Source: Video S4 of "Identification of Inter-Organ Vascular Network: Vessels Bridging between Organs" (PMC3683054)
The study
The authors use confocal and two-photon microscopy of living transgenic zebrafish larvae to examine the blood vessels in and around the liver and pancreas, and ask how vessels relate to neighbouring organs during development.

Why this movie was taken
It is one of the time-lapse recordings used to follow vessels over time in the region between the two organs. Larva Tg(lfabf:TagRFP-Eco.nfsB;fli1:egfp);Tg(elaA:TagRFP-Eco.nfsB), filmed from about 4.5 days post fertilization, anaesthetised with Tricaine, in agarose, at 28 °C; no other treatment is stated. Green: EGFP in vascular endothelial cells (fli1). Red/orange: TagRFP in both liver (lfabf) and exocrine pancreas (elaA), so colour alone does not tell the organs apart, and the frames carry no organ labels. Single 3D-rendered confocal view from the right side, dorsal up, anterior left. A small overview inset appears at upper right in some frames. One stack about every 30 min; 49 frames; the printed clock runs from 0 to about 23 h 30 min. Scale bar 50 µm.

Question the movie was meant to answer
Do the vessels in the region between liver and pancreas change over about a day, and if so where, when and how?

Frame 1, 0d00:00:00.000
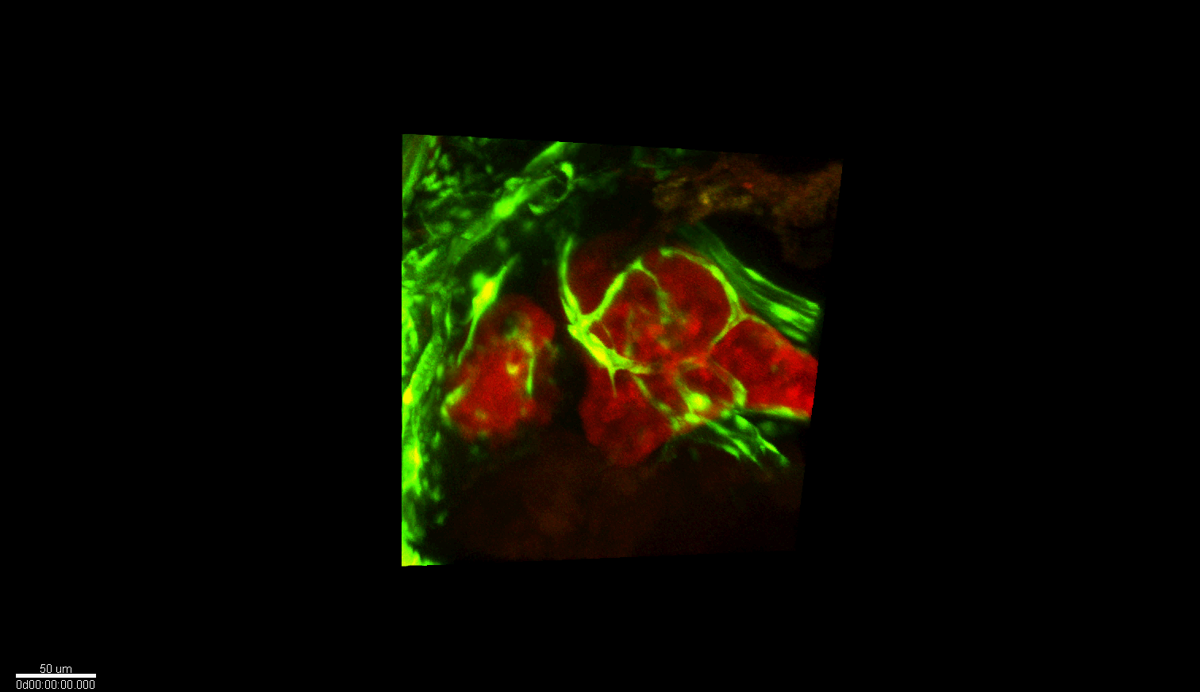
The system is the blood supply of two gut-derived organs in a larva of about 4.5 days. Hepatocytes and pancreatic acinar cells both carry TagRFP, while endothelial cells carry EGFP. Endothelial cells line the vessels that feed and drain these organs; in zebrafish generally, the left subintestinal vein drains into the liver as the hepatic portal vein (PMC4689221). New connections can form when endothelial cells send out sprouts that meet and open a lumen, and unused branches can regress. The nitroreductase fusion could ablate cells if given a prodrug, but none is stated, so this should be normal development.

Two TagRFP tissue masses lie apart. The small anterior one is probably liver and the larger, lobed posterior one probably exocrine pancreas: in another right-side movie of this study, where the organs carry different labels, liver lies anterior to pancreas. The shared label here cannot prove it. Endothelium already runs around the posterior lobes in branching arcs that converge at their anterior edge, where a thick junction extends one branch dorsally and a short, tapering spur ventrally, perhaps a sprout. The dorsal arc is not complete: at its apex two endothelial ends face each other across about 13 µm of acinar tissue, and the anterior end turns inward as a side branch. The anterior mass holds only short endothelial segments, and no clear vessel bridges the dark gap between the masses. One frame cannot show growth or flow.

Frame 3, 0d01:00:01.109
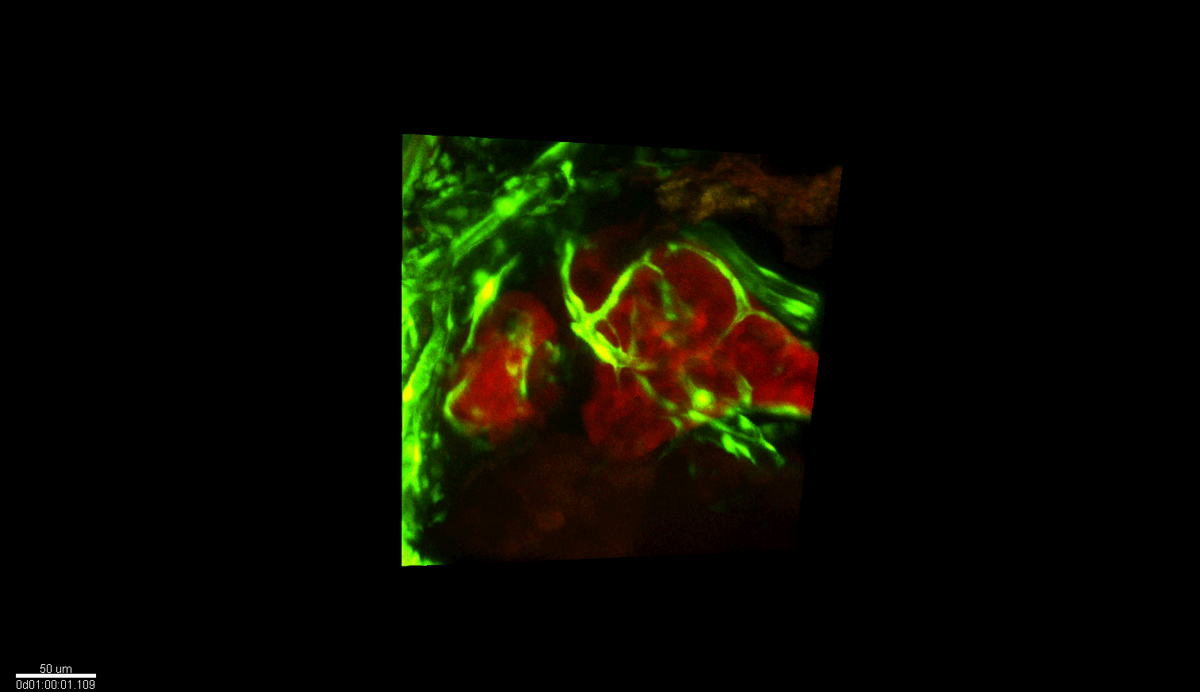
The main vascular scaffold holds steady over this hour: endothelial cells keep the same arcs around the posterior lobes, the same thick anterior junction and the same dorsal branch, and no vessel crosses the gap between the organs. This suggests the larger vessels are already established, with any remodelling confined to finer processes.

The ventral spur from the junction looks shorter and thinner, as if its endothelial cell were pulling back. Exploratory sprouts in other vessels often extend and retract through actin turnover before they anchor, so this would not rule out later growth. On the anterior mass, endothelium along the ventral-anterior edge becomes more continuous, and small patches on the edge facing the gap become clearer. These could be endothelial cells spreading over the probable liver, but a slight tissue shift in depth could do the same. Such a shift probably also explains the fading of the small posterior endothelial ring, so I would not call that regression.

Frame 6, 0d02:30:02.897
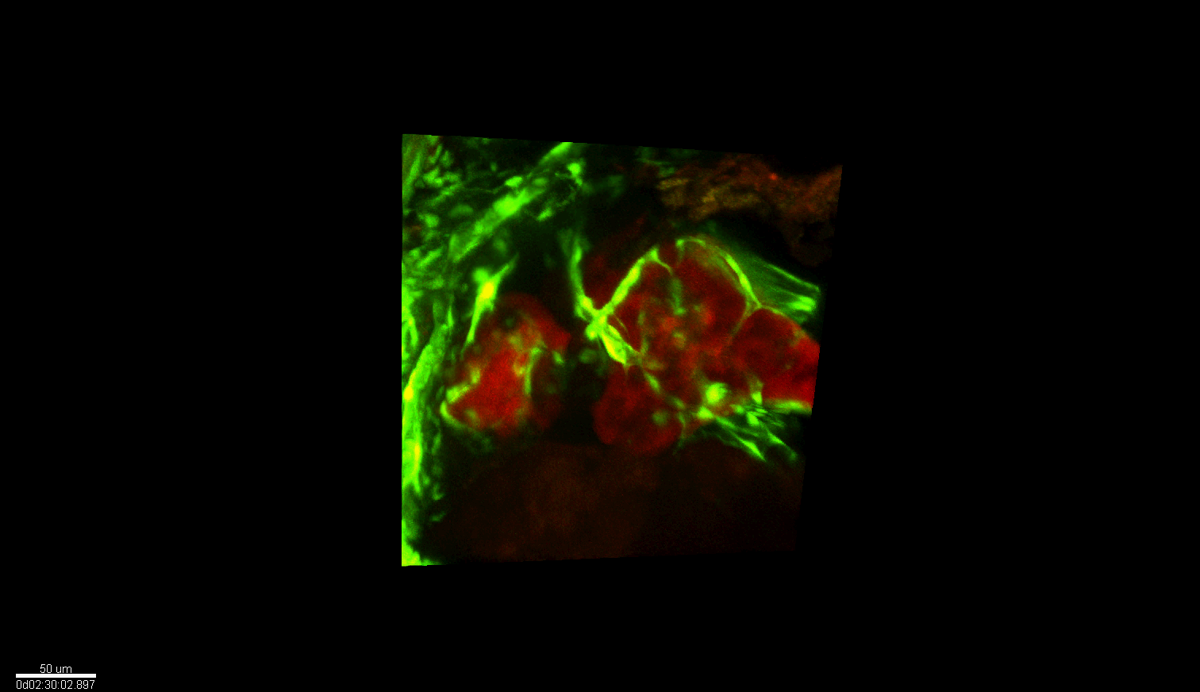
Endothelial cells are starting to occupy the gap between the organs, while the main scaffold stays in place. A faint EGFP patch lies in the gap beside the junction by 1 h 30 min, and by 2 h 30 min there are several between the junction and the probable liver, covering roughly twice the area seen at 1 h. A small rounded bump also forms on the junction's gap-facing side, distinct by 2 h and bright by 2 h 30 min, perhaps an endothelial cell body or a blunt protrusion. The patches are separate and form no continuous vessel. They could be thin processes, cells moving into the imaged depth, or non-endothelial fli1-positive cells, so persistence is the test.

The ventral spur almost disappears at 1 h 30 min, then is traceable again as a fine, faint filament at 2 h and 2 h 30 min. Its lobe shifts at the same time, so a brief retraction and a change in depth are both possible, and lasting withdrawal is not supported. On the probable liver, a gap-facing endothelial patch persists with varying brightness. Its TagRFP tissue now reaches a little farther toward the junction, perhaps through growth or gut movement, which would shorten the distance a sprout must cross.

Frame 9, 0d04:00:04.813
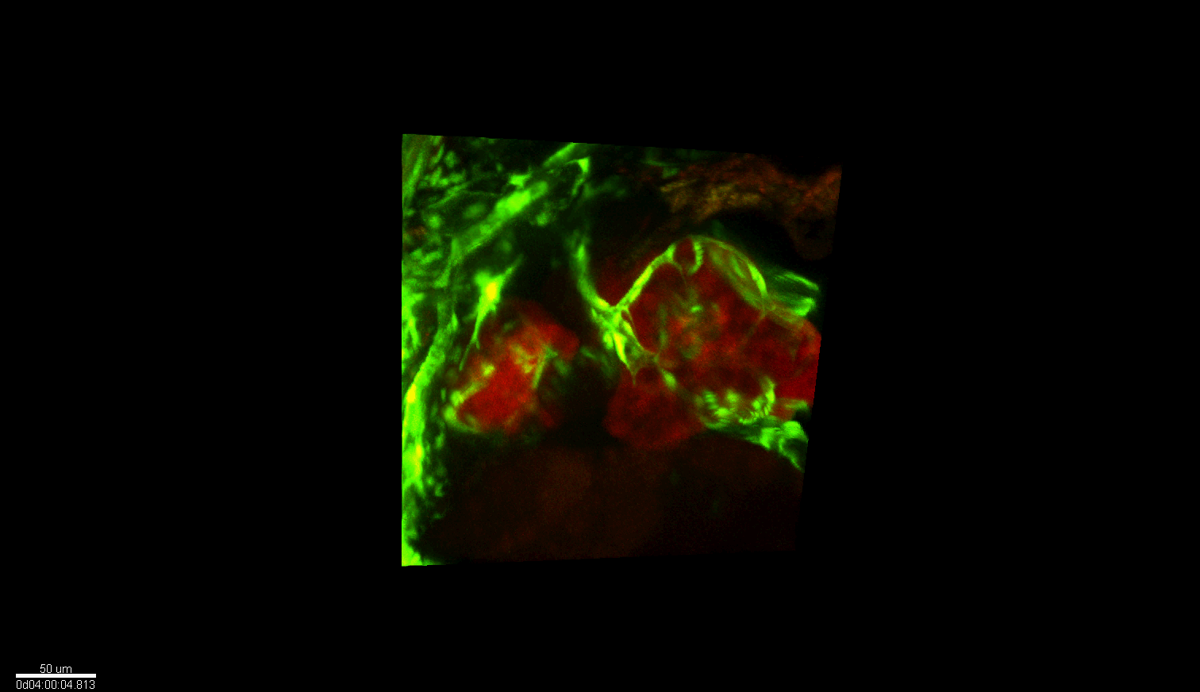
The endothelium on the junction's gap-facing side is persisting and spreading without yet joining the two organs. The rounded bump remains as a bright spot tucked against the junction from 3 h through 4 h, so it behaves more like a resident endothelial cell body than a protrusion that comes and goes. Weak EGFP patches stay in the gap in every stack from 2 h 30 min to 4 h and reach close to the probable liver's nearest corner by 3 h 30 min. Their positions change between stacks, but their persistence makes real cells or thin processes more plausible than a single depth artefact. None forms a continuous vessel.

The fine ventral spur is still present at 3 h and is clearer at 4 h. On the probable liver, a gap-facing endothelial strand persists, leaving possible partners on both sides.

In the probable pancreas, the break at the dorsal arc's apex remains open, and its posterior end now shows a short inward finger. The lobes shift and change outline, carrying their vessels along, probably because gut contractions push them. The serrated vessel edges at 4 h fit motion during scanning, so the broader dorsal arc, the finger's exact length and the altered ventral loops are not good evidence of new growth.

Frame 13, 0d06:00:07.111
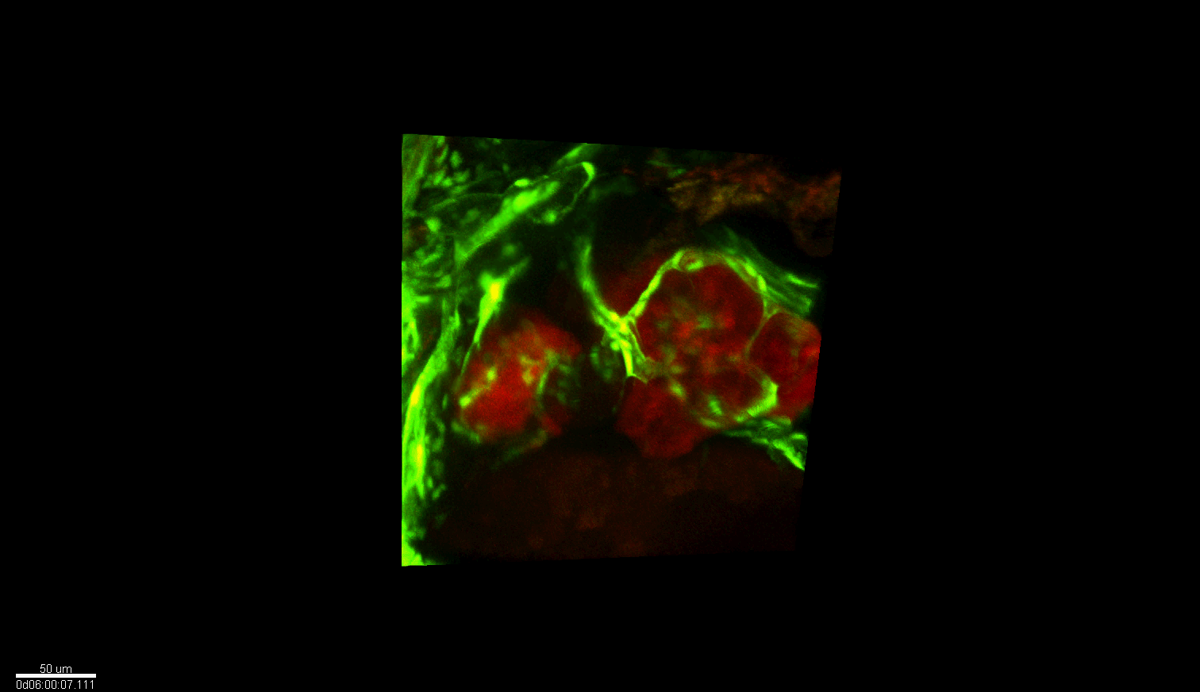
Endothelial cells beside the junction keep probing the gap, still without linking the organs. At 4 h 30 min weak EGFP patches lie along both sides of the gap; by 5 h those next to the junction form a looser group with pointed ends, at 5 h 30 min short arms reach out from the junction, and at 6 h the patches form a broader, mottled cluster. Shape changes from stack to stack, but the signal is never lost at this site, which favours cells or processes that extend and retract there. Non-endothelial fli1-positive cells remain possible.

The junction's ventral tip is bright and blunt by 6 h, and from 5 h 30 min a hair-thin process trails from it along the gap-facing side of the ventral lobe. It could be a filopodium-like extension or a thin endothelial edge. Across the gap, small EGFP patches persist on the probable liver's facing edge.

In the probable pancreas, the two ends of the dorsal arc draw together: the break at the apex narrows to about 8 µm at 4 h 30 min and 5 µm at 5 h 30 min. Either the ends are extending or the acinar tissue between them is being squeezed out as the lobes shift. The ventral loop loses its serrations by 6 h, supporting motion during scanning as their cause.

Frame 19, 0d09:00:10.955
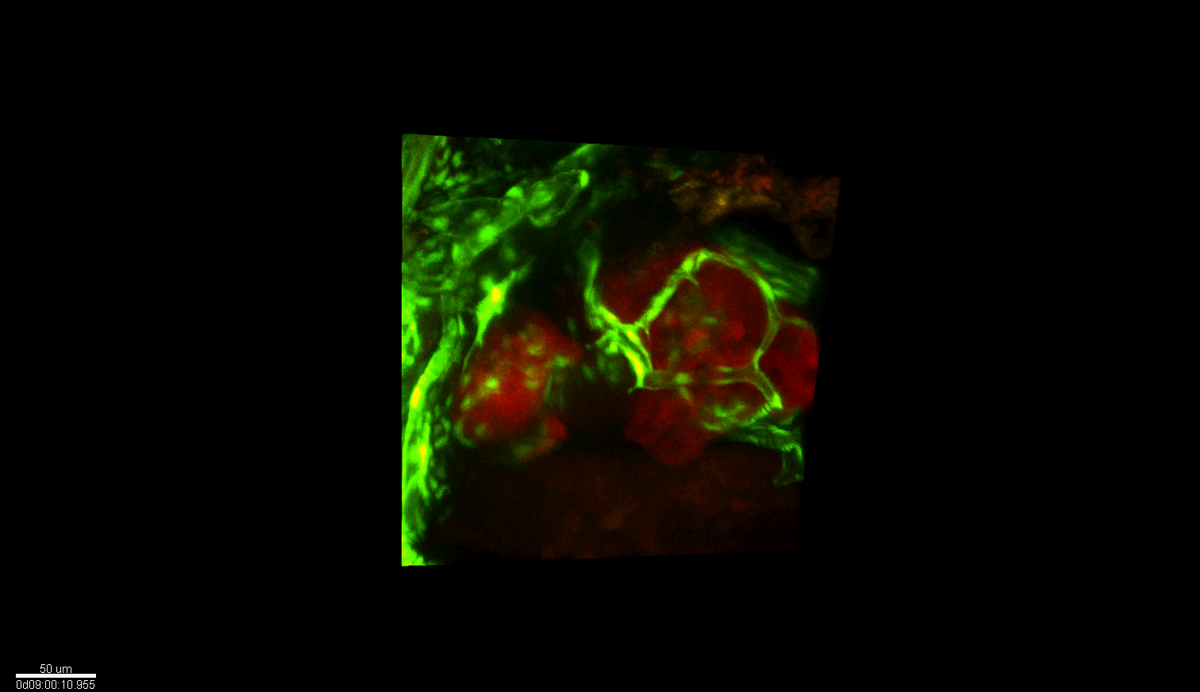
Endothelial cells at the junction now probe directly toward the probable liver. A hair-thin process from the junction's ventral tip already reaches most of the way across the gap at 7 h, is nearly straight and close to 40 µm long at 7 h 30 min, remains long but faint at 8 h and 8 h 30 min, and is reduced to a short stub by 9 h. That reach and loss within about two hours fits a filopodium-like extension that found no stable anchor, though it could have left the imaged depth. Separately, the EGFP patches on the junction's gap-facing side spread, and by 8 h 30 min to 9 h they lie as scattered patches and short points nearer the liver. The cells there may be moving forward, but no continuous vessel or lumen joins the organs.

In the probable pancreas, a vessel between the lobes appears nearly continuous from junction to posterior-ventral loop at 7 h 30 min and 9 h, with two parallel edges as expected of walls around a lumen. Because it fades in between, shifting lobes probably exposed an existing vessel. The break at the dorsal arc's apex closes further, from about 4 to 5 µm at 6 h 30 min to about 1 µm at 8 h, with the ends touching by 9 h. The inward spur beside it is the base of the side branch present at the start, so it is not a new sprout.

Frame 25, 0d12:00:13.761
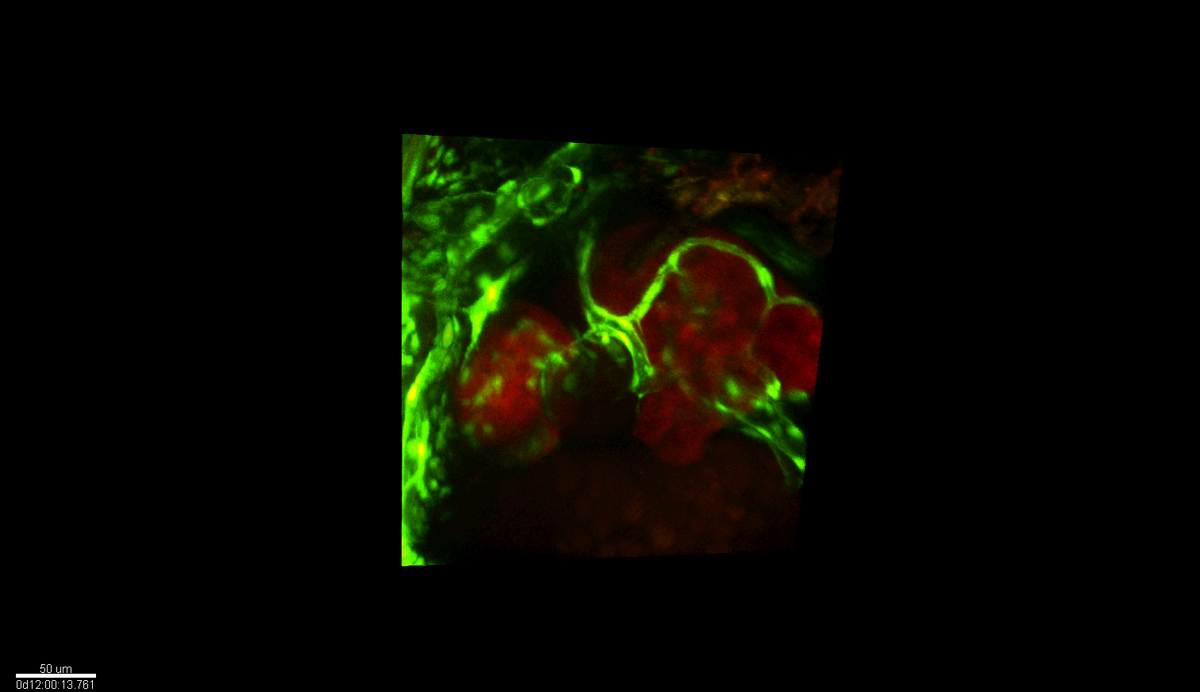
Endothelium now appears to bridge the two organs. A short process on the junction's gap-facing side points toward the probable liver by 9 h 30 min and comes close to its nearest corner at 10 h. By 10 h 30 min to 11 h a thin strand meets the endothelial patches there. It remains through 12 h, running almost unbroken into brighter EGFP on the liver's facing edge; its weakest point is about twice as bright by 11 h 30 min as at 10 h 30 min. Unlike the ventral filament lost by 9 h, it persists at one site, which favours anchored contact. Extension seems mainly from the junction, though liver endothelium may have reached out too. In other zebrafish vessels, VE-cadherin patches at such contacts turn into junctional rings around a new lumen within about 4 to 6 h (PMC8380458); here no lumen or flow is visible, and the strands could still overlap in depth.

The EGFP patches ventral to the bridge weaken by 12 h; their cells may have joined it or left the imaged depth. In the probable pancreas, the two halves of the dorsal arc now meet at the apex and read as one continuous vessel by 12 h, a second place where endothelial ends have come together, although lobe movement could have done this. The interlobar vessel fades as the lobes shift, so regression is unproven. Only the short base of the dorsal arc's inward branch is visible, probably because the rest lies deeper.

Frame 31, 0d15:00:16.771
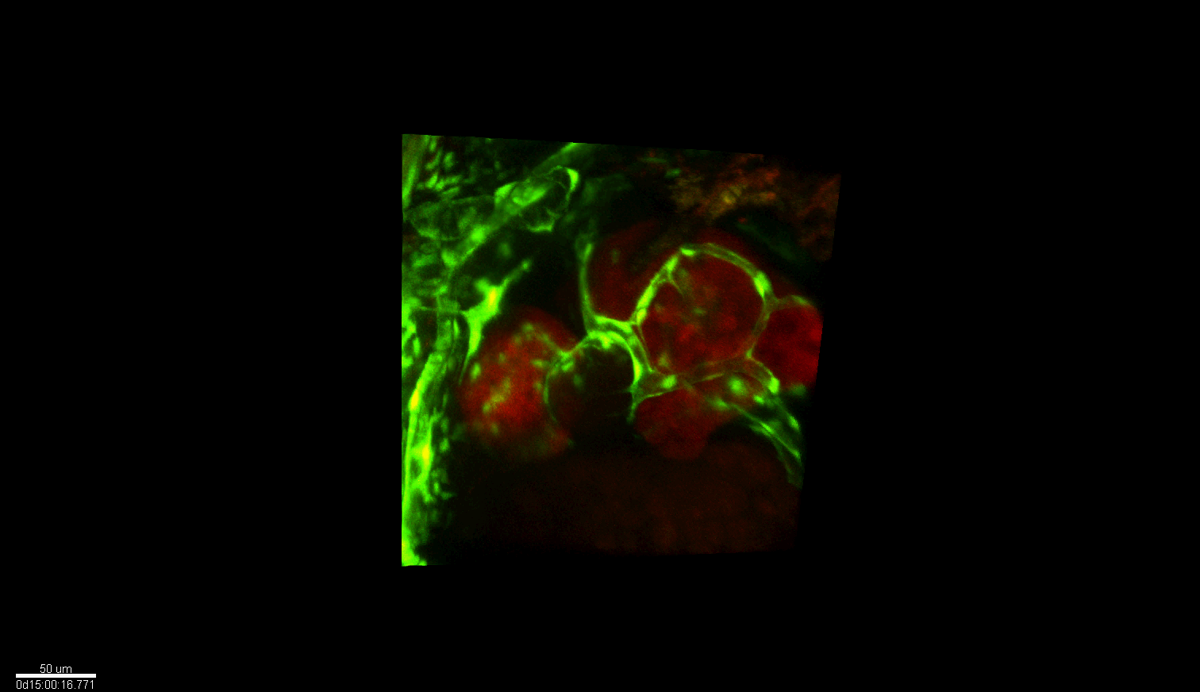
The endothelial bridge between the organs is being consolidated. The strand persists for the whole three hours and by 14 h 30 min to 15 h is brighter and thicker. It now merges with a smoother, curved line of endothelium along the probable liver's facing edge. Contact lasting this long favours anchored junctions, probably with more cell or membrane moving in, over a passing filopodium. Some scattered patches ventral to it clear as the line becomes continuous, so those cells may have joined it. No lumen or flow can be resolved.

The bridge and liver-edge line curve around a dark, rounded area, so the "gap" may hold an unlabelled organ whose surface guides the endothelium. Gallbladder is the best candidate, since it lies on the right in nearly all wild-type larvae at 5 days (PMC10581383), though gut remains possible. At 15 h two hair-thin processes leave the junction's ventral tip and start across this body's ventral side, a renewed attempt at the route abandoned at 9 h.

In the probable pancreas, the interlobar vessel reappears from 13 h 30 min and joins the posterior-ventral loop by 15 h, almost encircling the large lobe. Its earlier fading was therefore not lasting regression. The dorsal arc stays continuous, and more of its inward branch comes into view by 15 h.

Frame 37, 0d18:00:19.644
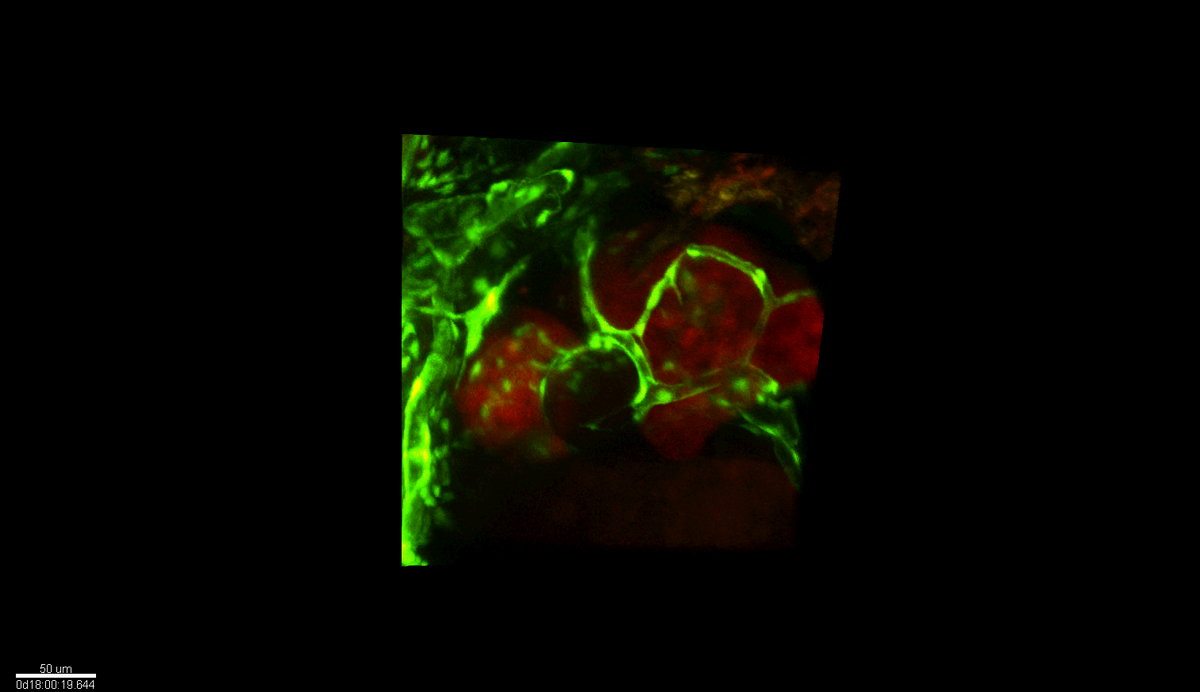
The endothelial bridge between probable liver and probable pancreas has held for another three hours, long enough to look like an established connection. Its brightness and thickness vary little, so the fast phase of bridging seems over, although no lumen or flow can be resolved.

Endothelial cells are exploring a second route, around the ventral side of the unlabelled rounded body. One or two hair-thin processes from the junction's ventral tip stay in view, with small bright points on them by 16 h to 16 h 30 min. From 17 h one point becomes a brighter node with short arms, and by 18 h a fine process links it back toward the junction. The node could be the front of a migrating endothelial cell where filopodia meet, or a separate fli1-positive cell. The line on the liver's facing edge curves down toward it, but the ring is not closed. The path along the body favours guidance by its surface, and the body is probably gallbladder, though gut remains possible. The 7 h 30 min filament was lost, so this one must persist to count as a vessel.

In the probable pancreas, the interlobar vessel is continuous for most of the interval, supporting an established vessel. The dorsal arc's inward branch reaches visibly deeper into the lobe at 16 h to 17 h 30 min, but as its deeper part was visible before, a change in depth may explain the extra length.

